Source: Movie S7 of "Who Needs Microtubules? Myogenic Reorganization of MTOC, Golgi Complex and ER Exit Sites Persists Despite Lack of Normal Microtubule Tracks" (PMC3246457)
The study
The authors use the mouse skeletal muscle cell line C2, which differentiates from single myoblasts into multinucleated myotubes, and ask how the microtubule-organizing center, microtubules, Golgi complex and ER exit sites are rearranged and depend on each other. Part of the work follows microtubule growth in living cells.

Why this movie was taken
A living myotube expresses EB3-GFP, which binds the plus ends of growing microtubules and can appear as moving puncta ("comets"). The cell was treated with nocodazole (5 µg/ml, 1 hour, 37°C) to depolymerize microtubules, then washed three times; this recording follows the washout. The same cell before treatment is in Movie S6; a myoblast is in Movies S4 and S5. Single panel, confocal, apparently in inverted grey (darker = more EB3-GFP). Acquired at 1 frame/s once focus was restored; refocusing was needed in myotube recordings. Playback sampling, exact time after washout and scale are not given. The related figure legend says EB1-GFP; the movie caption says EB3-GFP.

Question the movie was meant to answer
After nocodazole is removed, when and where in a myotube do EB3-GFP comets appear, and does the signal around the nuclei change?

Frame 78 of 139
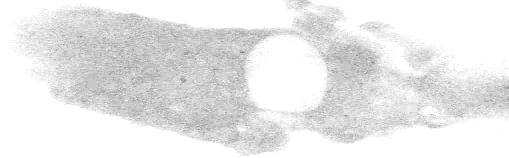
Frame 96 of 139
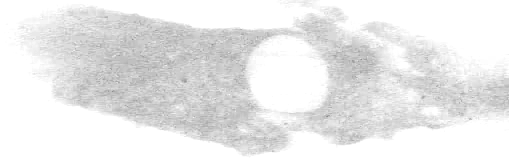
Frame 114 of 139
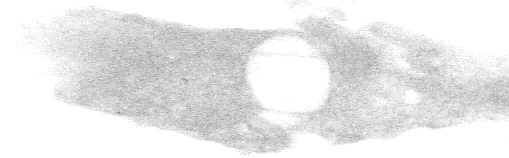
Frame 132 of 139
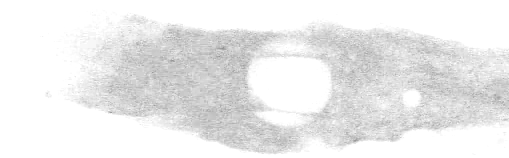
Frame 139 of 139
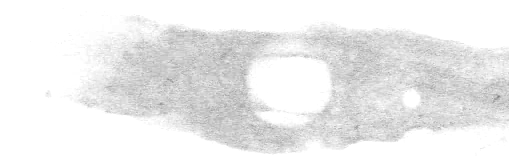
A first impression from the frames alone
The first sustained plus-end tracks run from the blunt end toward the nucleus, not outward from it. In the frames, two parallel EB3-GFP streaks about a quarter of a nuclear width apart (clear at 99 and 103), and later a third in the main body (107-127), advance along the long axis toward the nucleus at roughly 1-2% of a nuclear width per frame. Because EB3 marks plus ends, the minus ends of these microtubules must point toward the blunt end. Inference: the first durable microtubules here were nucleated, or survived as drug-resistant seeds, in peripheral cytoplasm far from the nucleus and from the anchored spot. A simple model of regrowth radiating from the nuclear envelope does not predict this. Other late puncta move away from the nucleus, so the polarity is a local bias near the blunt end, from very few tracks.

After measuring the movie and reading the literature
Early microtubule regrowth in a myotube runs both ways
In one muscle cell washed free of nocodazole, three growing microtubule tips left of the nucleus move toward it and two move away, the earlier part of the cell's "blunt end" turns out to be where it leaves focus, and no preference for the nucleus can be established.

The tests that would settle this (several cells, full volume, tubulin and seed markers) cannot be run: there is one myotube washout movie, in one plane. Within it, three of five distinct moving tracks left of the nucleus go toward it and two go away.

The three inward tracks are real. Detection, kymographs and path fitting recover two parallel streaks and a third in the main body, moving at roughly 0.7-1.3 pixels per frame in their fast phase. Frame-shuffled data gave no moving event above score 8, against twelve, and cell drift is far too small. They begin around frames 60-70 as slow spots that later speed up, as expected if tips restart while drug leaves (inference).

A bias toward the nucleus is not established. On the lower contour of the same end a fourth streak moves away at similar speed, and a short one leaves the left nuclear rim. One measurement went against me: a sensitive filter counted 11 inward against 4 outward events left of the nucleus. But it showed the same rightward excess on the other side, 14 to 5, where rightward means away. With drift corrected and static spots removed, the left has 5 to 2 events, the five being only those three tracks, and the right 6 to 2. So any residual preference is rightward across the cell, not toward the nucleus, and untreated myotubes show a similar imbalance. Injected spots were recovered equally both ways, 12 of 12 each.

'First' is not secure either: rim and right-side events are as early. The 'blunt end' is mostly optical. At frames 1, 20 and 40 the cell reaches the left border, before treatment it runs off the frame, and the visible end recedes almost 100 pixels as focus shifts. That could hide outward tips at the far left. It does not create the fast tracks: one slows while the edge accelerates.

The best reading is ordinary: a few microtubules regrow with mixed polarity from cytoplasmic sites. Movement is seen; seeds, nucleation and minus-end position are untested. The source paper reports late, peripheral comets and Fig 11B pictures what appears to be this pair without direction; it also shows abundant rim microtubules with very weak EB1, so missing comets do not mean missing nuclear growth. PMC5640514 shows regrowth from pericentrin-positive cytoplasmic seeds in C2C12 cells. Only the direction of five tracks in one cell is left as new.

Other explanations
1) True local bias toward the nucleus. FOR: A-C are the longest left-side tracks; raw filter counts 11 v 4 inward. AGAINST: only 3 of 5 distinct tracks; the rightward excess is also present right of the nucleus, where it points away. Loss of the left end from focus could hide outward tips there. About 0.09.
2) A cell-wide rightward preference, unrelated to this nucleus (for example set by another nucleus beyond the left border or by old microtubule bundles). FOR: drift-corrected events 11 rightward v 4 leftward over both sides; myotubes are multinucleated; the cell runs off-frame. AGAINST: events repeat tracks; residual drift inflates slow rightward events (excess shrinks from 17 v 4 to 11 v 4 on correction). About 0.12.
3) Focal drift sweeping a section along tilted static filaments. FOR: visible end recedes the same way, at a rate similar to A's slow creep in f60-96. AGAINST: A slows from 1.30 to 0.66 while the edge speeds up after f106; C lies deep in the body; D runs the other way. About 0.06; may contribute to the slow phase.
4) Motor-carried EB3 aggregate. AGAINST: elongated streaks along the path, gradual speed change; the aggregate-like anchored spot stays put. Not excluded without tubulin. About 0.03.

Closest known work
Nearest: PMC5640514 (opened in passages): C2C12 and human myotubes 5 min after nocodazole washout regrow microtubules from the nuclear envelope AND from pericentrin-, PCM1- or Akap450-positive cytoplasmic seeds. Same regrowth away from nuclei; fixed images, no tip direction in passages read. Left as new: direction of five tracks in one cell. PMC3246457 (source; opened in passages): same movie, late peripheral comets, the same pair pictured, no direction. PMC6759837 (opened in passages): adult mouse fibres, EB3 tips grow bidirectionally from static Golgi elements; later cell stage. PMC7349303 (review, opened in passages): nuclear envelope dominant, other sites and antiparallel microtubules between nuclei. PMC1971230 (opened in one passage): longitudinal microtubules; no washout direction there.

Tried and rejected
A check returned no output; rerun smaller as a check. Greedy extension latched onto static rims and duplicated C. A check direction counts for S2/S6 (thousands of events) are invalid: threshold too low and ties favoured -x; replaced by a check, adequate for S2 but not S6. A check lacked a zero-velocity class and drift correction, so slow nearly static spots were counted as rightward; a check corrects this and its counts are preferred, though both are reported. Late events after the f126-127 refocus are not counted because one, at (178,84), lies by the anchored spot. Speed in micrometres per second not given: playback sampling unknown.

